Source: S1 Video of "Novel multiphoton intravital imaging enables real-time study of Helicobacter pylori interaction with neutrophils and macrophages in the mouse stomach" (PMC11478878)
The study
The authors open the stomach of living, anaesthetised mice, hold the inner gastric mucosa under a suction-ring window, and film immune cells and H. pylori by multiphoton microscopy.

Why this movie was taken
It is a technical test of VivoFollow, software that measures the offset between successive image stacks and corrects the position during acquisition. The mouse is a LysM-GFP reporter (green, labelled leukocytes, mainly used here for neutrophils) infected with RFP-expressing H. pylori (red). Blue is second harmonic generation, which the caption assigns to vessels. The caption announces recordings without and with the correction; the first and last frames each show one full-size field, so the two are probably shown one after the other, but their order is not certain. Infection time is not given for this movie. The printed clock runs from 00:00 to 00:40, read as hours:minutes (40 min), and may restart between parts. Scale bar 20 µm.

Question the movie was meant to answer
How does the position of the tissue in the field of view behave over time, without and with live drift correction?

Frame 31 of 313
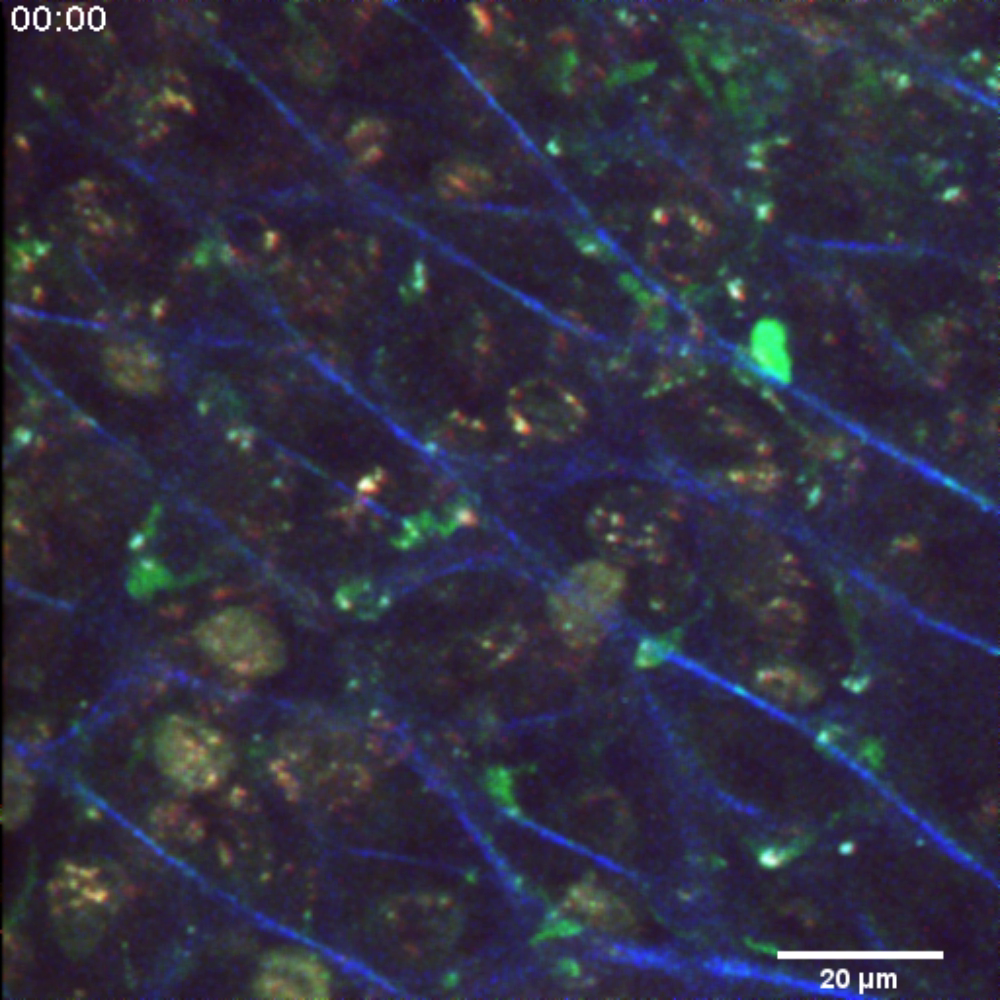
This is the gastric mucosa of a living mouse: epithelial glands set in a thin connective tissue, the lamina propria, which carries vessels and patrolling leukocytes. *H. pylori* infection normally draws neutrophils out of the blood into this tissue, where resident macrophages also sample their surroundings. The stomach stays perfused and attached to a breathing body, so heartbeat, respiration, muscle contraction and slow relaxation under the suction ring can all shift it. The opening card reads "No drift correction with VivoFollow", so this first recording shows how the stomach wall behaves when nothing compensates for that motion.

At time zero, long second-harmonic strands cross the field. The caption assigns them to vessels, but in stomach mucosa this signal usually comes from collagen in the stroma and around glands (PMC6444446), so they probably trace the matrix, some of it around vessels. As fixed scaffold, they are good landmarks for drift. One compact cell about 8 µm long, with very strong LysM-GFP, lies against a strand and is probably a neutrophil. Dimmer, angular or branched GFP cells are more likely macrophages or monocytes. Rounded granular bodies about 10 µm across emit in both the GFP and RFP channels, suggesting autofluorescent mucosal cells; their puncta cannot be called bacteria with confidence. The tissue looks structurally intact here, but a single time point cannot reveal drift or migration.

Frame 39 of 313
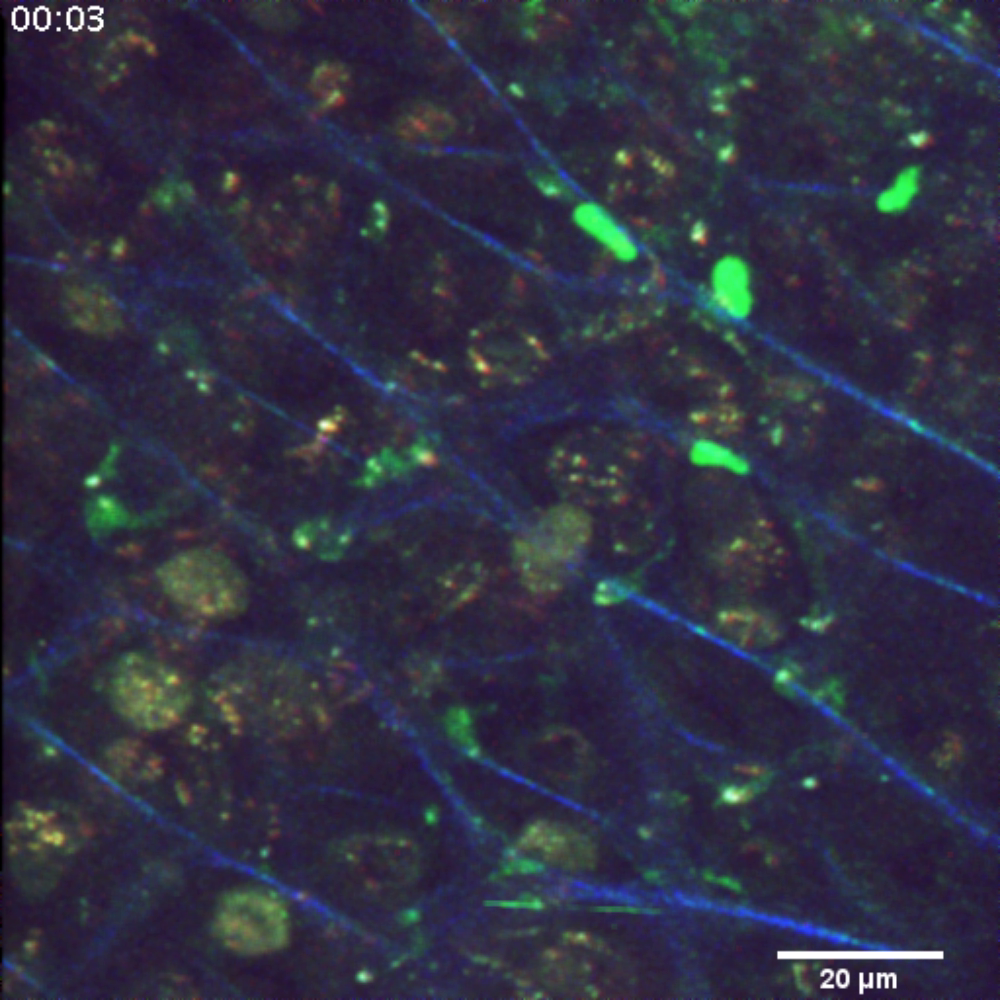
The uncorrected mucosa is sliding as one piece: strands, granular cells and dim GFP cells all shift together by about 8-9 µm in 3 minutes, with little change in spacing. The steady pace, near 3 µm per minute, fits slow creep or relaxation of the stomach wall better than breathing or heartbeat, which would make it oscillate. The bright neutrophil keeps its place against its strand, so its apparent travel is tissue motion; it is probably arrested there.

Real cell traffic stands out against that background. Between 2 and 3 minutes, three more strongly LysM-GFP-positive cells appear, at least two lying along strands; one is a rod about 9 by 3 µm, as expected of a neutrophil squeezed into a capillary. Thin streaks by another strand probably record cells passing faster than the scan. Delivery by blood flow is therefore likely, though entry from another depth remains possible. This strengthens the caption's vessel assignment: many strands probably follow capillaries.

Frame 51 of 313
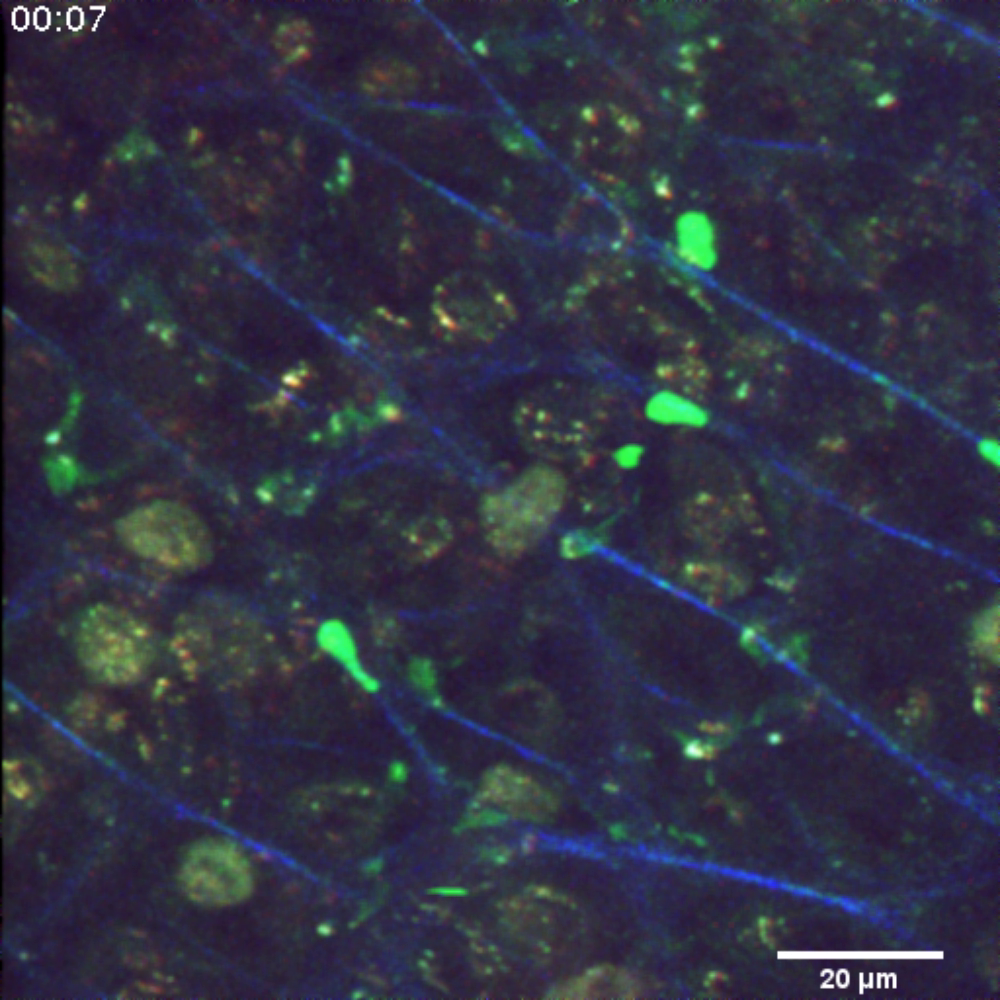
The stomach wall is still creeping in the same direction, but more slowly: strands, granular cells and the arrested neutrophil shift together by about 7 µm in 4 minutes, just under 2 µm per minute. A slowing drift fits relaxation of the held tissue. Because the same landmarks stay sharp, loss of focus is unlikely to explain cells vanishing.

Leukocytes are instead turning over on a scale of minutes. The rod-shaped cell and another bright GFP cell leave between 4 and 5 minutes. On a lower strand, a cell stretches from roughly 8 to 11 µm by 5 minutes, is gone at 6, and a cell occupies the same spot at 7, either a new arrival or the same one returning. By 5 minutes a teardrop-shaped cell has lodged on another strand, its narrow end along it, and it then moves only with the tissue; it is probably wedged in, or adhering to, a narrow capillary. Recurrent streaks near the lowest strand strengthen the case for flow.

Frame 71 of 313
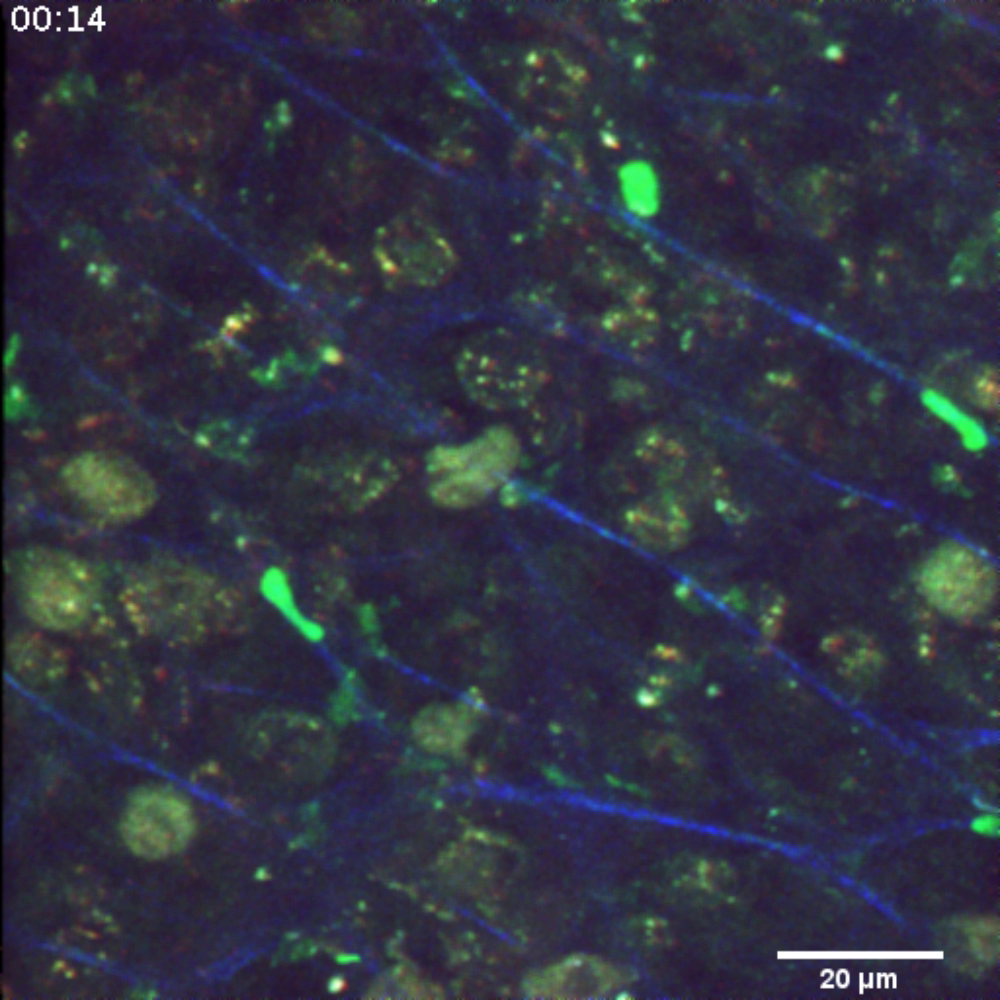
The stomach wall is still sliding in the same direction as an intact sheet, about 9 µm in 7 minutes, but unevenly. It hardly moves by 8 minutes, jumps about 2.5 µm by 9, averages about 1 µm per minute to 13, then lurches roughly 3.5 µm by 14. Relaxation alone would keep slowing, so small contractions or slips under the ring probably add to it. A central granular cell also changes profile, hinting at a slight depth shift.

LysM-GFP cells are behaving in two ways. The original neutrophil, the teardrop cell and a rod of about 9 by 3 µm on the upper strand ride with the tissue throughout, so they are held in place; drift merely brings the rod fully into view. On the next strand, the spot used at 3-5 and 7 minutes flickers between full and empty: vacant at 8 and 9, filled by an elongated cell at 10 and 11, vacant at 12, filled at 13, vacant at 14. Granules beside it stay sharp when the cell is missing, so defocus alone is unlikely. Repeated lodging in one narrow capillary segment fits best, though one cell slipping briefly out of the imaged depth is possible. Others appear in only one time point, consistent with rapid transit, probably in blood.

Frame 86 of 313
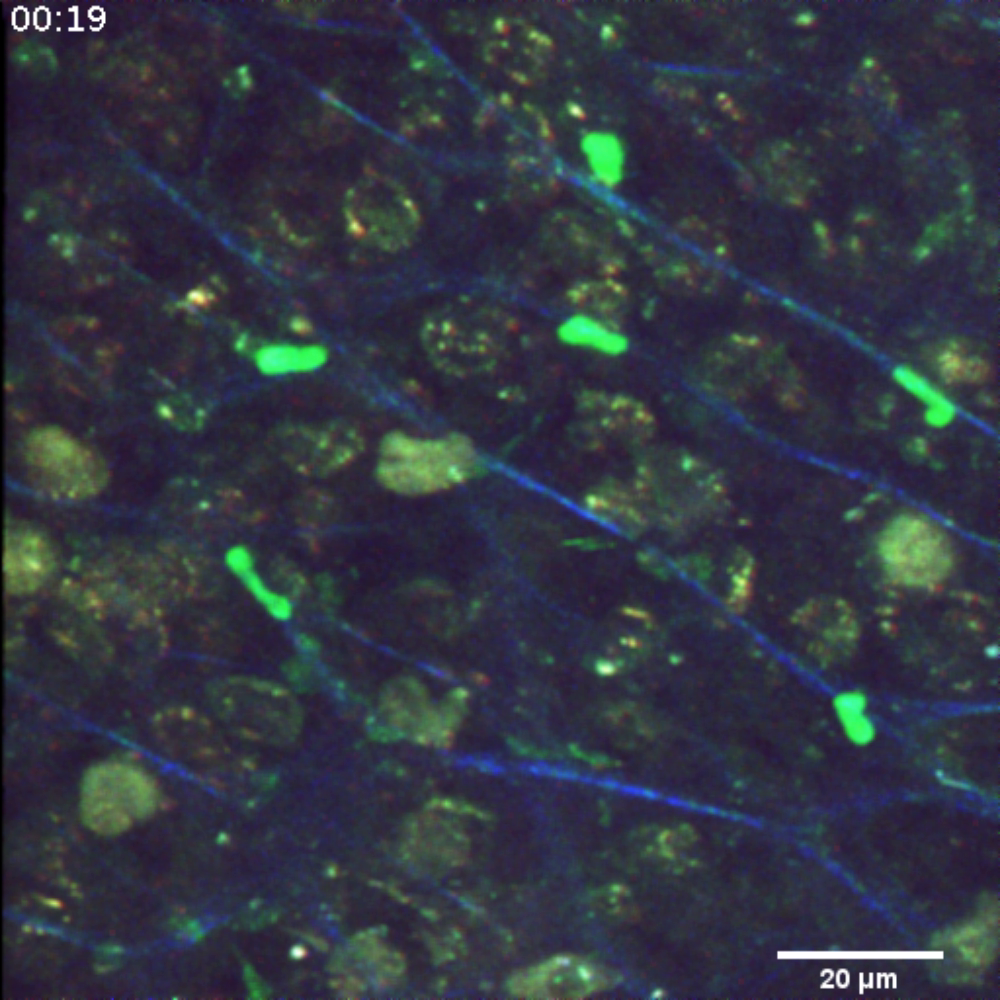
The stomach wall keeps creeping the same way, about 6 µm in 5 minutes, without another lurch. The central granular cell broadens and a neighbour becomes two-lobed, so the uncorrected tissue is probably also shifting slightly in depth.

Within this moving sheet, LysM-GFP cells become more numerous: three bright cells plus one at the margin become six. By 17 minutes a wedge-shaped cell fills the same middle-strand spot that kept emptying and refilling earlier, lengthens along it to about 10 µm at 18 and then roughly holds its place, suggesting a neutrophil deforming as it lodges in a capillary. Near the fork of a lower strand, a cell shows at 16, is missing at 17, and a compact cell sits there at 19; a sixth appears only at 19. Sharp, abrupt arrivals beside persistent landmarks favour delivery by blood over depth shift, but cannot show infection-driven recruitment. The three long-held cells stay put, although the teardrop cell thins into a dumbbell, probably squeezed by a narrow vessel.

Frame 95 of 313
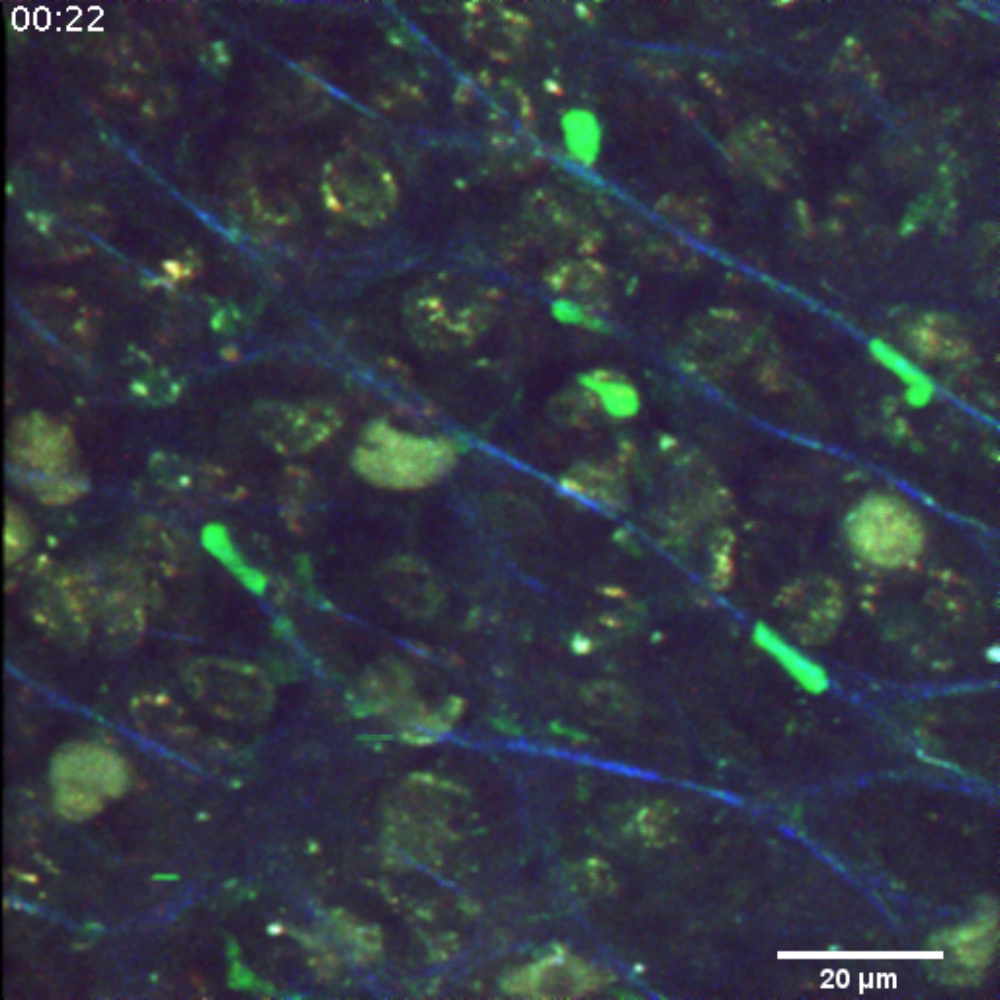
LysM-GFP cells now show movement that drift alone cannot explain. The cell at the lower fork starts compact, becomes broad and two-lobed at 20 minutes, then narrows into a rod about 11 by 2-3 µm along one branch by 22. Its centre advances about 6 µm away from the fork relative to nearby granular cells. If this is one cell, it is probably a neutrophil deforming to enter a capillary; crawling and pressure from flow could both produce this.

Exchange continues elsewhere: the cell seen only at 19 minutes is gone by 20, and another appears at 21 and extends a thin projection at 22. The middle-strand cell thins, then shrinks to a short tip with a fading tail, so it is leaving or sinking out of plane. Six bright cells remain, so arrivals and departures roughly balance.

The uncorrected wall still slides about 4 µm in 3 minutes, carrying the original neutrophil, hooked rod and dumbbell cell with it.

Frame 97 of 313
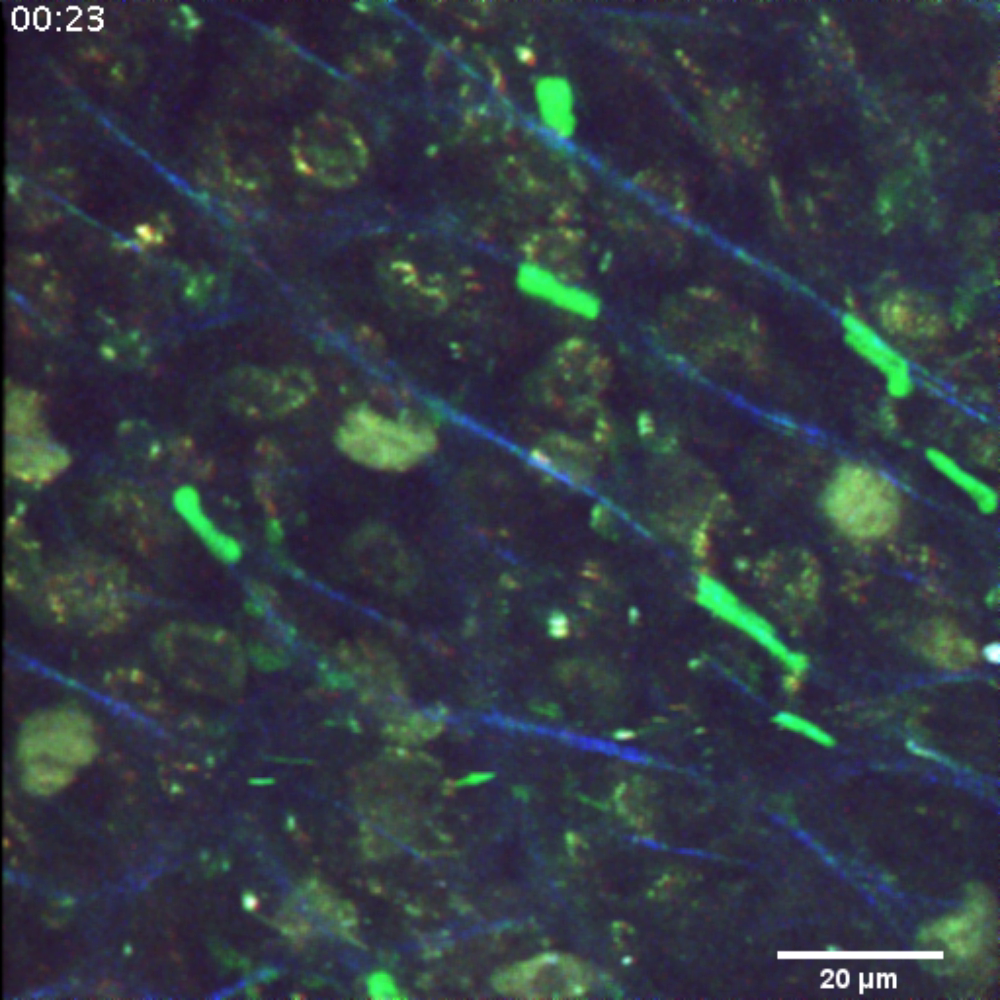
The stomach wall lurches again, carrying strands, granular cells and the original neutrophil together by about 4.5 µm in one minute, against 4 µm over the previous three. A small contraction or a slip under the ring fits better than steady relaxation.

The cell that left the lower fork keeps going: relative to the tissue, its leading end advances about another 4 µm along the strand. It also seems to stretch from about 11 to 17 µm, but nearby spots are doubled, so movement during the scan may account for much of this; the hooked rod's split outline is probably the same effect. The dumbbell cell on its own strand, by contrast, only rides with the tissue and is still lodged.

LysM-GFP cells keep turning over. The cell with the projection is gone, while a slender rod about 10 µm long and a shorter sliver appear at sites empty a minute earlier, probably delivered by blood. The middle strand again holds a full rod about 11 by 3 µm, so its earlier fading may have been a temporary depth change rather than departure, unless another cell replaced it.

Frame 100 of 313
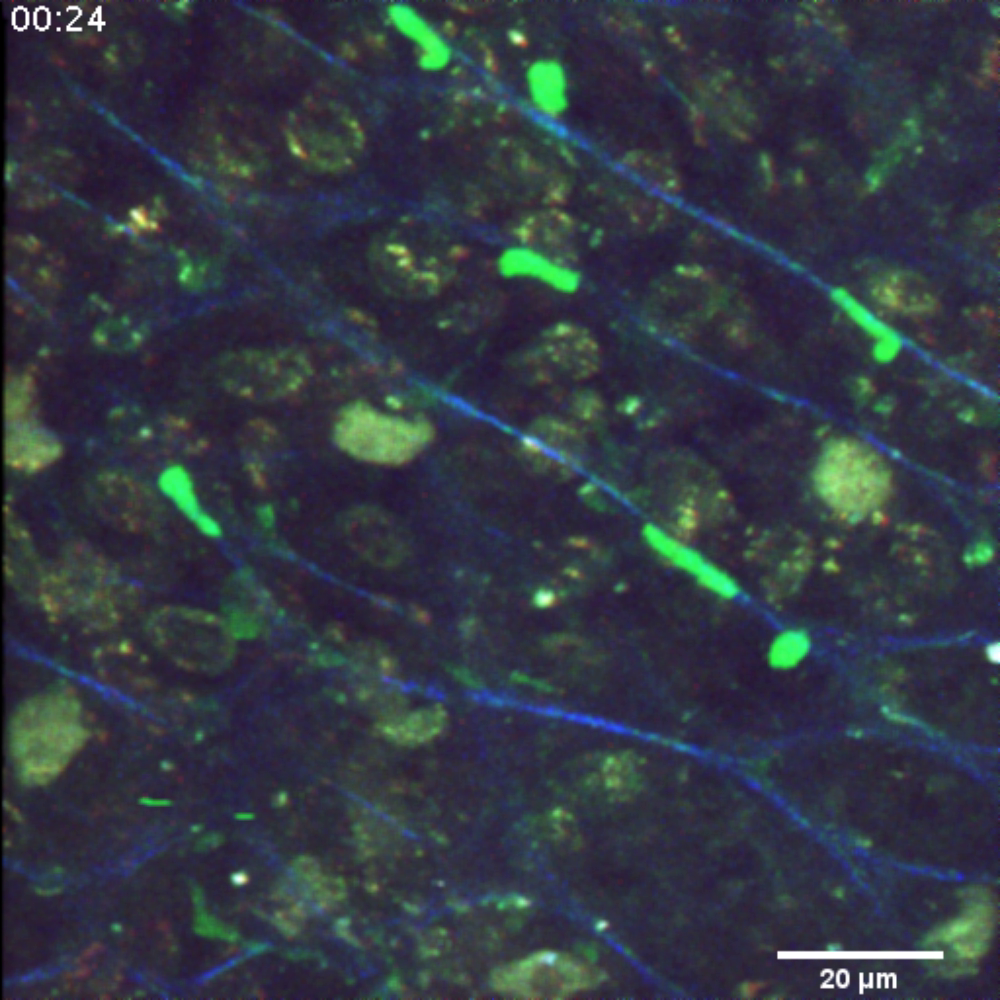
The LysM-GFP cell that left the lower fork keeps advancing along its strand, so it is moving under its own power or being pushed, rather than lodged. After allowing for tissue drift, its centre lies about 7 µm further from the fork than a minute ago, in the direction it has followed since it entered, and it measures about 13 by 3 µm. The previous 17 µm outline therefore probably came mostly from motion during the scan. Behind it, at the fork it vacated, sits a compact cell about 5 µm across; a second neutrophil arriving at the same entrance fits best, though a second cell hidden in the longer outline is possible.

Turnover continues elsewhere: the slender rod and sliver are gone, and a hooked rod appears on the upper strand near the original neutrophil, probably delivered by blood. That neutrophil, the older hooked rod and the middle-strand rod stay held; the dumbbell cell also stays but becomes club-shaped. The wall's lurch eases to about 2-3 µm in the same direction, and outlines sharpen again, supporting scan distortion earlier.

